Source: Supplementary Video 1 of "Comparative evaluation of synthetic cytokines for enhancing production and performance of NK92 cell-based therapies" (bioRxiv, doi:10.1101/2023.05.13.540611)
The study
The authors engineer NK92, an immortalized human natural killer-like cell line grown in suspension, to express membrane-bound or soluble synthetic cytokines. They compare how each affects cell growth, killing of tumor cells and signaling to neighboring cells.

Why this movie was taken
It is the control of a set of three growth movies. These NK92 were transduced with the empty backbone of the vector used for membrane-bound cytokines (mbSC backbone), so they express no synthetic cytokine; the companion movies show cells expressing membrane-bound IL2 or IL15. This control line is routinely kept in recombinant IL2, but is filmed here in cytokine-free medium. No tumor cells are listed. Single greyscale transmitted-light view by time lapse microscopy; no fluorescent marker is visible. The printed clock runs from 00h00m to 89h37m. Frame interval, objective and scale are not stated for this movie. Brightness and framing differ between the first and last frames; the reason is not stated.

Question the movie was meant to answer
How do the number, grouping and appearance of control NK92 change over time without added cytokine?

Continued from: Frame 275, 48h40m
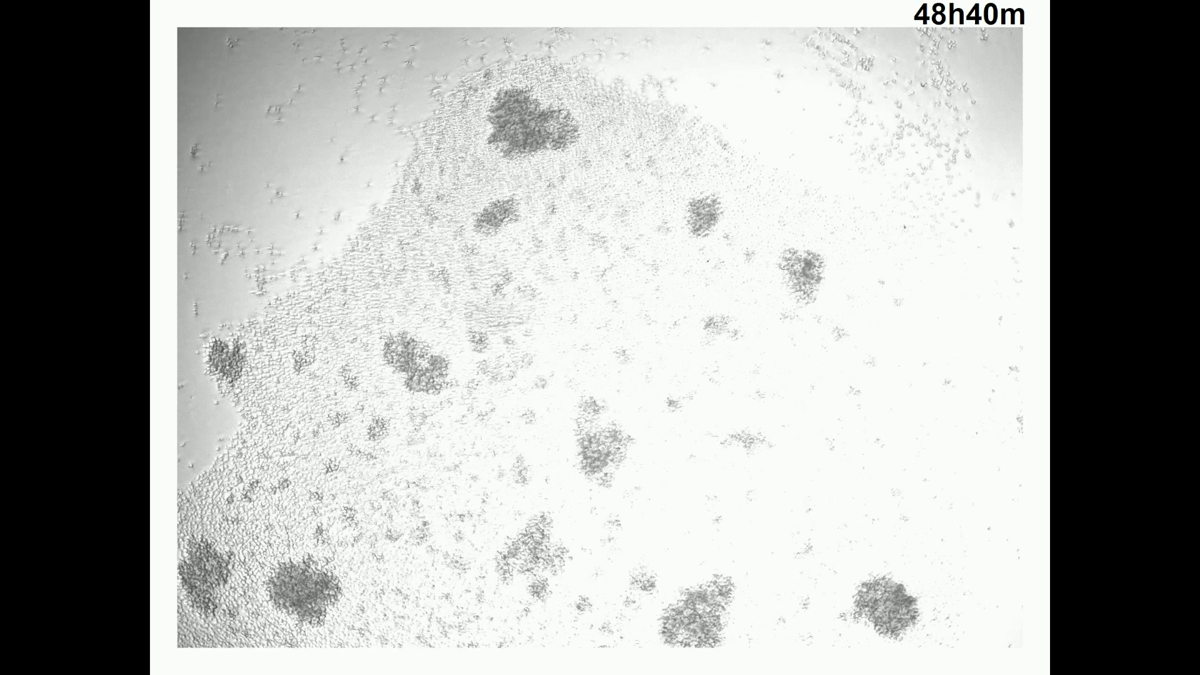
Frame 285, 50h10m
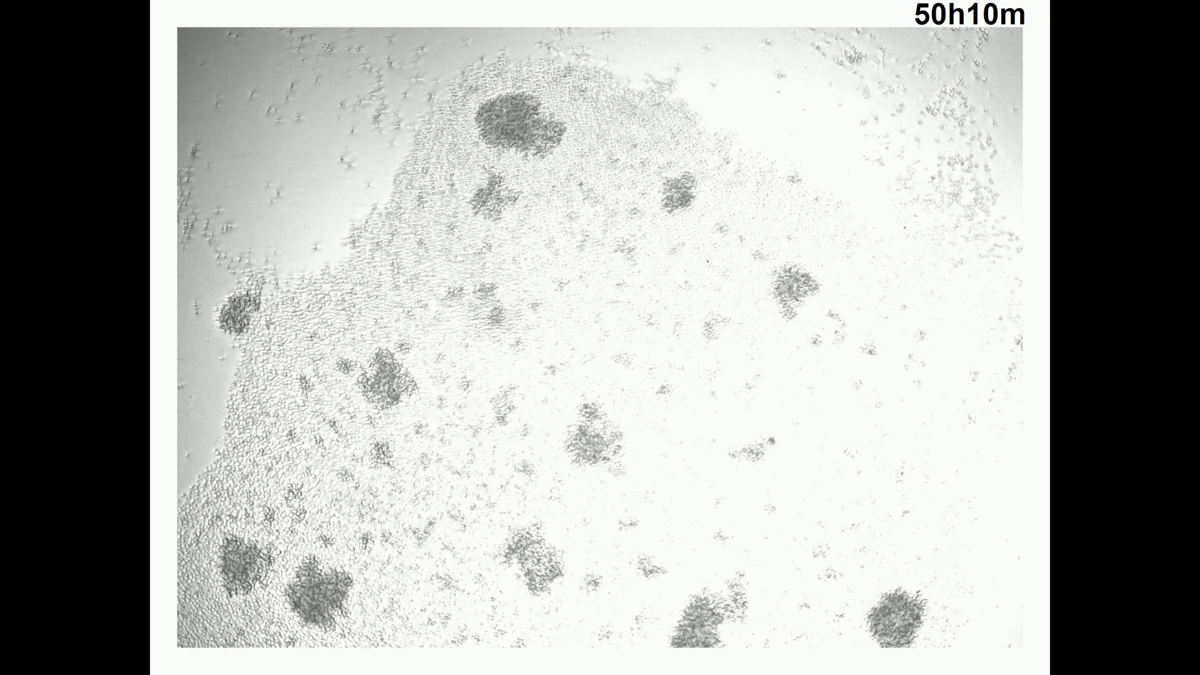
The control NK92 are still remodelling aggregates reversibly, and lobes do not have to become separate clusters. In the left sheet, the two-lobed group shortened one lobe to a small foot within about 30 minutes, then drew it in to form a single ragged mass by 50h10m. The form I said it had kept was therefore temporary. Its cells probably crawl past one another while adhesion keeps them together, although gentle flow could also reshape a loose group.

The joined pair at lower left has moved fully back into view as one cohesive mass, which strengthens the case for a lasting fusion. It now lies closer to its large neighbour, but the two have not joined. By contrast, the small group below the top aggregate has loosened.

At the sheet's left border, loose cells filled a bay as the nearby aggregate moved up along the margin. Such local redistribution shows neither growth nor cytokine-withdrawal death, but adhesion clearly persists at 50 hours.

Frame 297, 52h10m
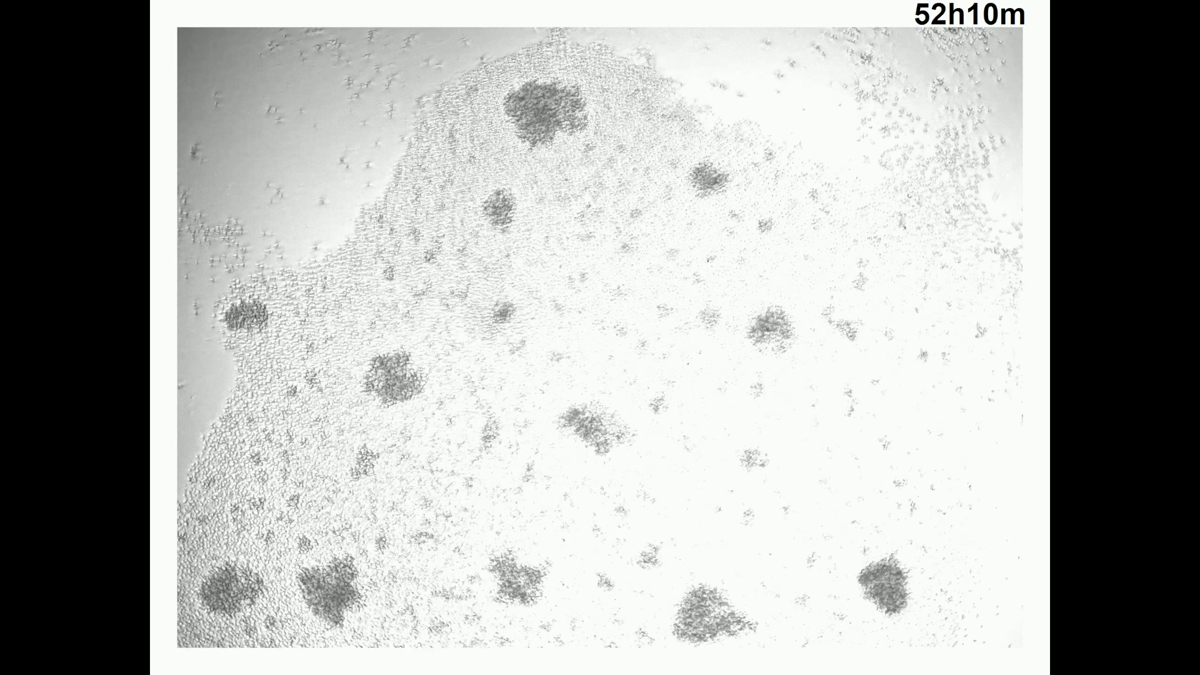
The control NK92 can still pull loose groups back together at 52 hours without IL2, but their aggregates are getting smaller overall. Since 42h40m the top aggregate has lost about a third of its footprint and the lower-right one nearly two fifths, with both fully in view, while the sheet of loose cells has persisted and spread. Reversible contacts therefore sit on top of a net loss of cells from the aggregates, most simply explained by shedding outpacing recapture.

The central group opened into patches around 51h10m, then regathered into a short band. The patchy aggregate below it also loosened and tightened, and the small group beneath the top aggregate became compact. In the left sheet, an aggregate linked to a small satellite by an arm and had become one rounded mass by 52h10m. Crawling cells that keep exchanging contacts could explain these cycles, with currents perhaps assisting.

Proximity alone does not ensure fusion: the two large lower-left aggregates came almost into contact, then moved apart intact. Brief or weak contact, or flow separating them, could explain this. Whether any cells are dying cannot be seen.

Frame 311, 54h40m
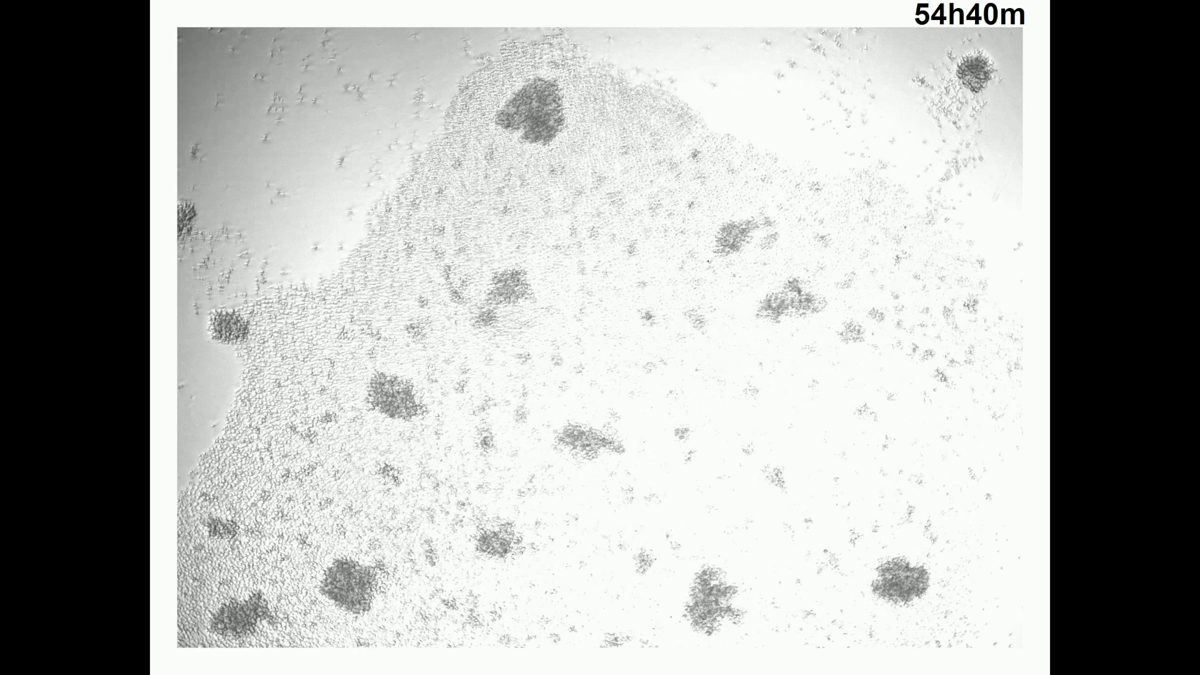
The control NK92 population is gaining aggregates here through arrival, while those already present keep shrinking. One compact aggregate came in over the top edge near the upper-right corner by 52h40m, another at the left edge by 53h10m, and a small one at the lower-left edge by 53h40m. Neither aggregate number nor cell cover in this field can therefore measure division. The top aggregate meanwhile lost about a sixth of its footprint within two and a half hours, probably by releasing cells into the sheet around it.

As the upper-right aggregate moved in, the broad scatter of loose cells there thinned to a trail beneath it. Currents probably carried both, although adhesion may have gathered some cells onto the aggregate.

The small group below the top aggregate travelled down to a smaller neighbour and touched it by about 53h40m; an hour later they remain two loosely joined bodies, so contact has not yet become full merging. At lower left, a large aggregate put out a lobe and drew it in within about an hour, while the right-central one loosened into a band. Cohesion varies locally, and death cannot be judged.

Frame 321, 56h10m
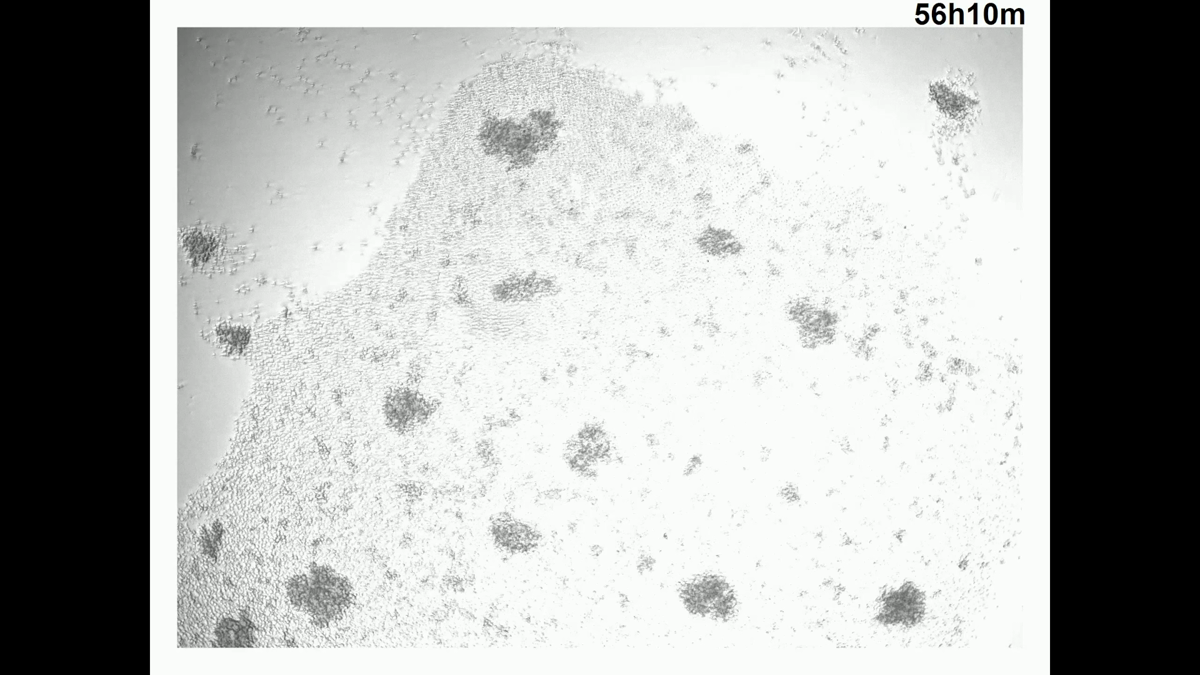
The control NK92 can still turn a loose contact into a full join at 56 hours without IL2. The two groups below the top aggregate, touching but distinct at 54h40m, became linked by a neck, then a curved band, and by 56h10m one elongated mass. This took about two and a half hours from first contact, so adhesion probably acts first and crawling cells then mix more slowly.

Several loose groups also tightened on their own: the ragged aggregate near the lower edge rounded up, the right-central band gathered into a compact patch, and the central one opened by 55h10m before regathering. The top aggregate did the opposite, its notch deepening into two lobes with no sizeable partner nearby. The upper-right aggregate became ragged among loose cells, so cohesion there may be weakening, or it may be a passing shape change.

Whole aggregates still drift at the left and lower edges, probably with currents, so neither growth nor cell loss can be measured here.

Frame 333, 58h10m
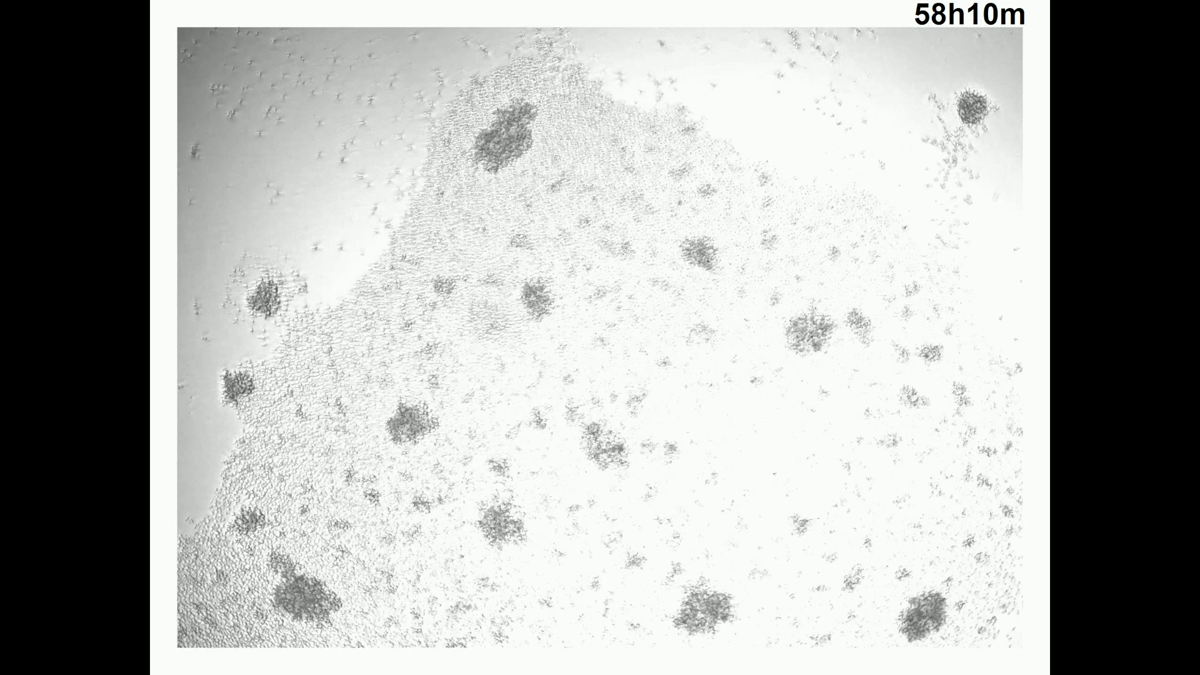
The control NK92 are compacting at several scales, so adhesion and motility persist at 58 hours without IL2. The two groups that joined below the top aggregate drew from a band into one rounded mass by about 57h40m and stayed so, which favours a lasting fusion. The top aggregate lost its notch and became a dense oval, with about a tenth less footprint, in line with its long decline. The upper-right aggregate rounded up as it drifted, leaving loose cells behind, so the raggedness I noted at 56h10m was a passing state, although it too is slowly getting smaller.

Loose patches in the sheet and to the right also gathered into small, discrete clumps. Crawling and renewed contacts probably drive this, and it needs no division. Released cells can evidently stick again, but into many small groups rather than a few large ones. The central group is the exception, opening into a ragged, tailed form.

The lower-left-edge aggregate moved steadily down past its large neighbour and out through the lower edge, with only a sliver left in view at 57h40m. It drifted out rather than fusing or dying.

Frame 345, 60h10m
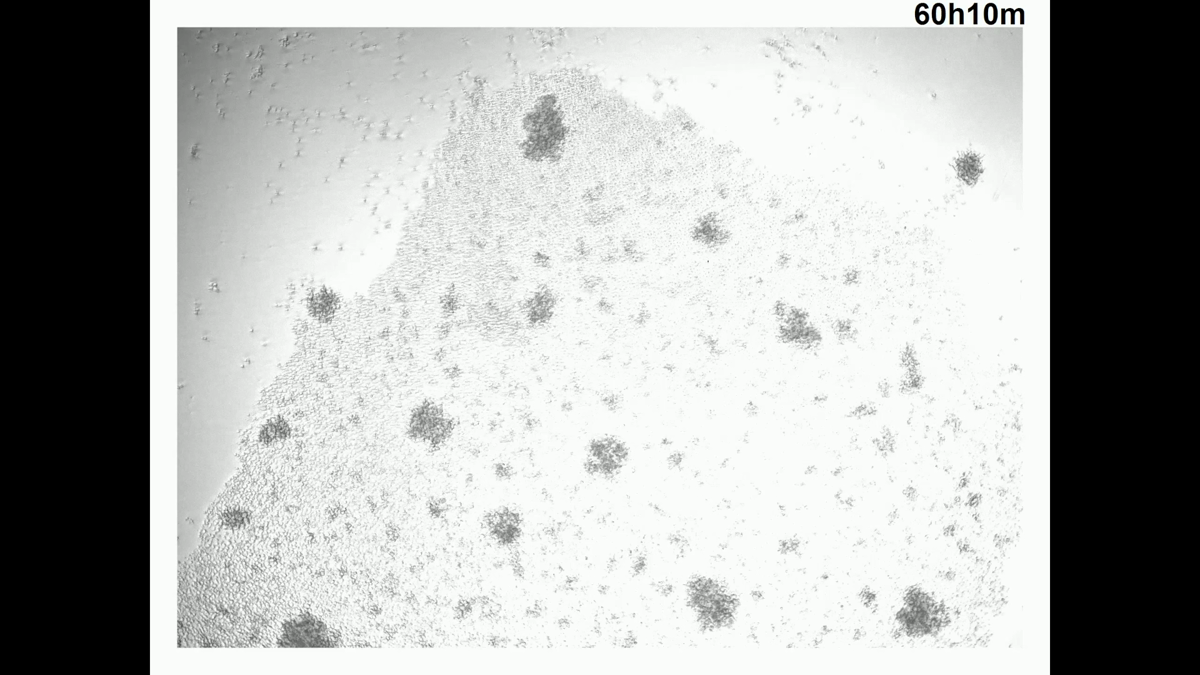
The control NK92 release more cells from their aggregates than they regain at 60 hours without IL2. The top aggregate lost about a fifth of its footprint in two hours although it stayed dense, and the number of sizeable aggregates is falling too, only partly through drift. One route is visible: the aggregate below and left of the central group put out a tail that became a small separate clump by 59h40m, while the main body stayed compact. Aggregates can thus directly supply loose cells and small clumps.

Contacts still reform. The central group, ragged and tailed at 58h10m, stretched into a flat band by 59h10m, then tightened into a rounded group within an hour, and two small clumps at right probably joined into one elongated body. The lower-left aggregate drew in its side lobe and rounded up before drifting partly through the lower edge.

The sheet's left border moved inward together with two aggregates along it, while some cells outside stayed put. Gentle flow probably carried the weakly attached cells. Death among released cells would not show here.

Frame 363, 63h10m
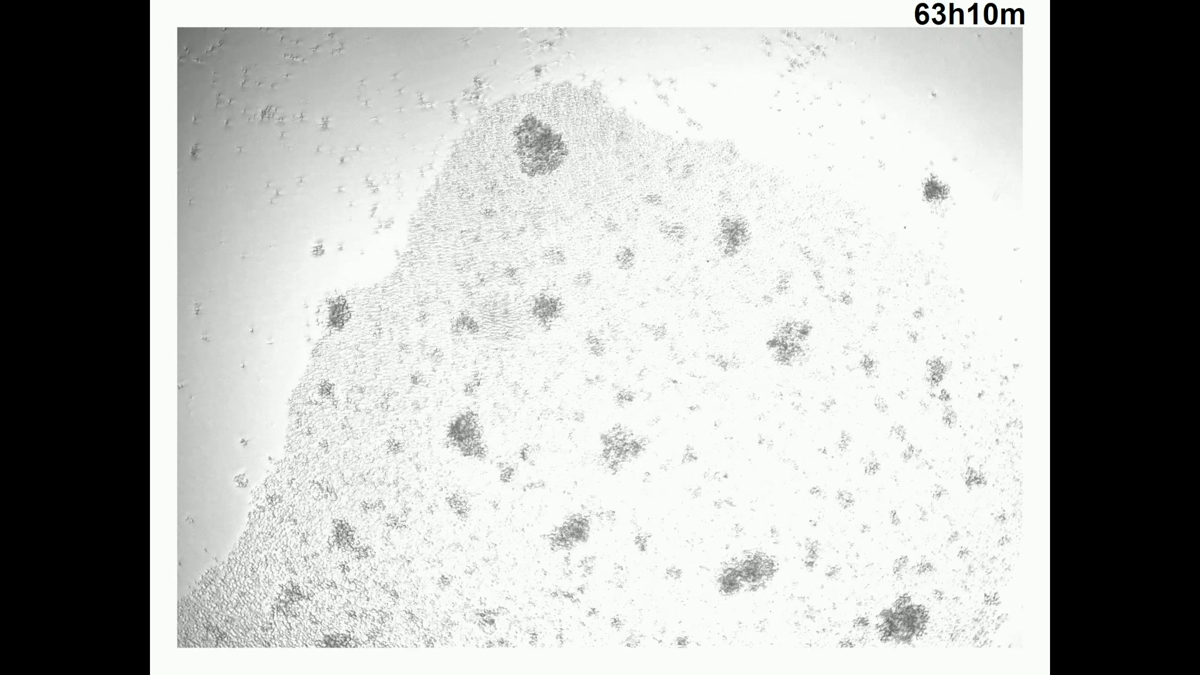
The control NK92 still recapture some shed cells at 63 hours without IL2, but fewer of their aggregates remain large. The clump I described as separate below the small aggregate at lower centre was reconnected by 60h40m, and within another half hour body and tail formed one elongated mass. The aggregate to its upper left loosened around 61h40m, then tightened by 63h10m. The top aggregate opened into lobes by 62h40m and closed within half an hour with almost no loss of area, so lobing alone does not signal breakdown.

Other groups ended looser or smaller: the central one opened into ragged patches, the lowest aggregate at the left margin became diffuse, and the compact one at upper right, well clear of other aggregates, lost nearly a fifth of its footprint. Sizeable aggregates fell from ten to seven, partly because the large lower-left one drifted mostly out of view. Shedding probably accounts for the rest; fading IL2 signals could favour it, but this view cannot show them.

The sheet's left border moved farther inward with aggregates along it, leaving a few small clumps outside. Gentle flow probably packed the weakly attached cells while those clumps stayed on the floor.

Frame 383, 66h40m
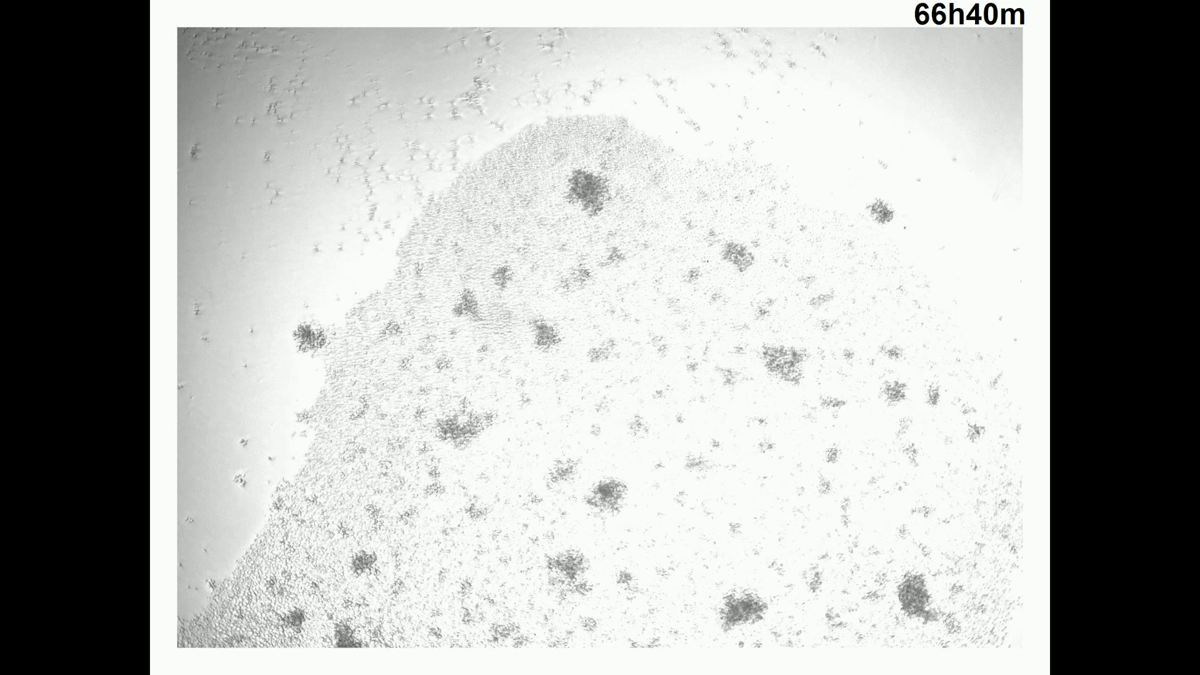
The control NK92 are losing their largest aggregates at 66 hours without IL2, even as smaller groups tighten. The top aggregate shrank by about 40% in three and a half hours, too much for compaction alone to be the obvious cause, and the upper-right one, reaching the sheet's edge, also dwindled. Both remain dense cores, so cells probably leave from the surface while inner contacts hold.

Local tightening continues. The central group, ragged at 63h10m, drew into a band by 65h10m and a compact mass by 66h10m. The two-lobed aggregate to its lower right became one rounded mass, and the diffuse group at the lower left ended compact. In contrast, the aggregate left of the central group spread into a ragged, elongated form. Its cells probably keep crawling and exchanging contacts.

One aggregate at the sheet's left border moved outward while the nearby margin drew inward, so aggregate and loose cells can move independently, probably in uneven flow or with differing attachment. More scattered cells and short chains now lie outside the upper-left border. Their increase within hours fits arrival or redistribution better than division.

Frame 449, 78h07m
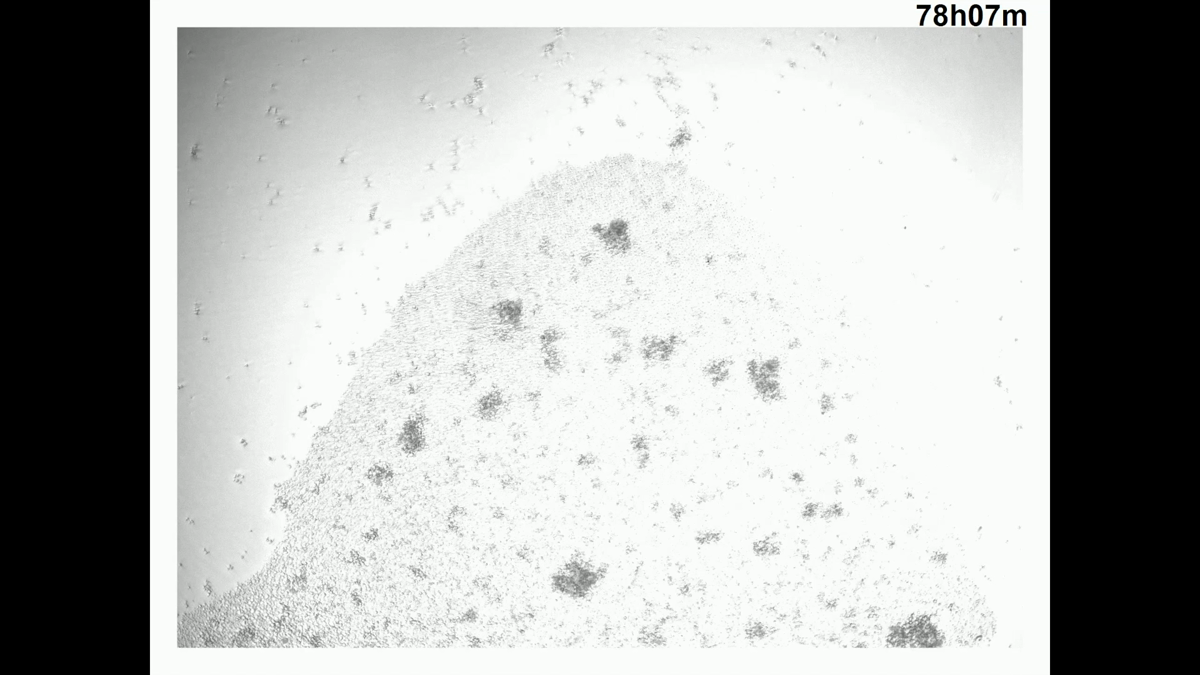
The control NK92 still join when aggregates meet, but the population is ever less aggregated by 78 hours without IL2. At lower right, an aggregate entered over the right edge by 67h37m, touched its larger neighbour by about 70h and was one mass with it by 71h07m. At lower centre, two neighbours touched around 68h37m and formed one rounded mass about two hours later, which then stretched and rounded again by 77h07m. Fusion within one to two hours shows that adhesion and cell rearrangement still work. Yet the top aggregate lost a further third of its footprint, and only about four sizeable aggregates remain against seven at 66h40m. Some left through the lower edge, but shedding probably accounts for much of the rest.

Two aggregates in turn came over the top edge and crossed the bare floor into the sheet, the first inside it by 69h07m, the second reaching its border by 71h07m with loose cells alongside. That scatter had cleared by 72h07m while floor chains stayed put. The joint travel of aggregates and loose cells favours slow currents, which probably also drew the sheet into its narrower dome. Arrival, not division, supplied these cells.

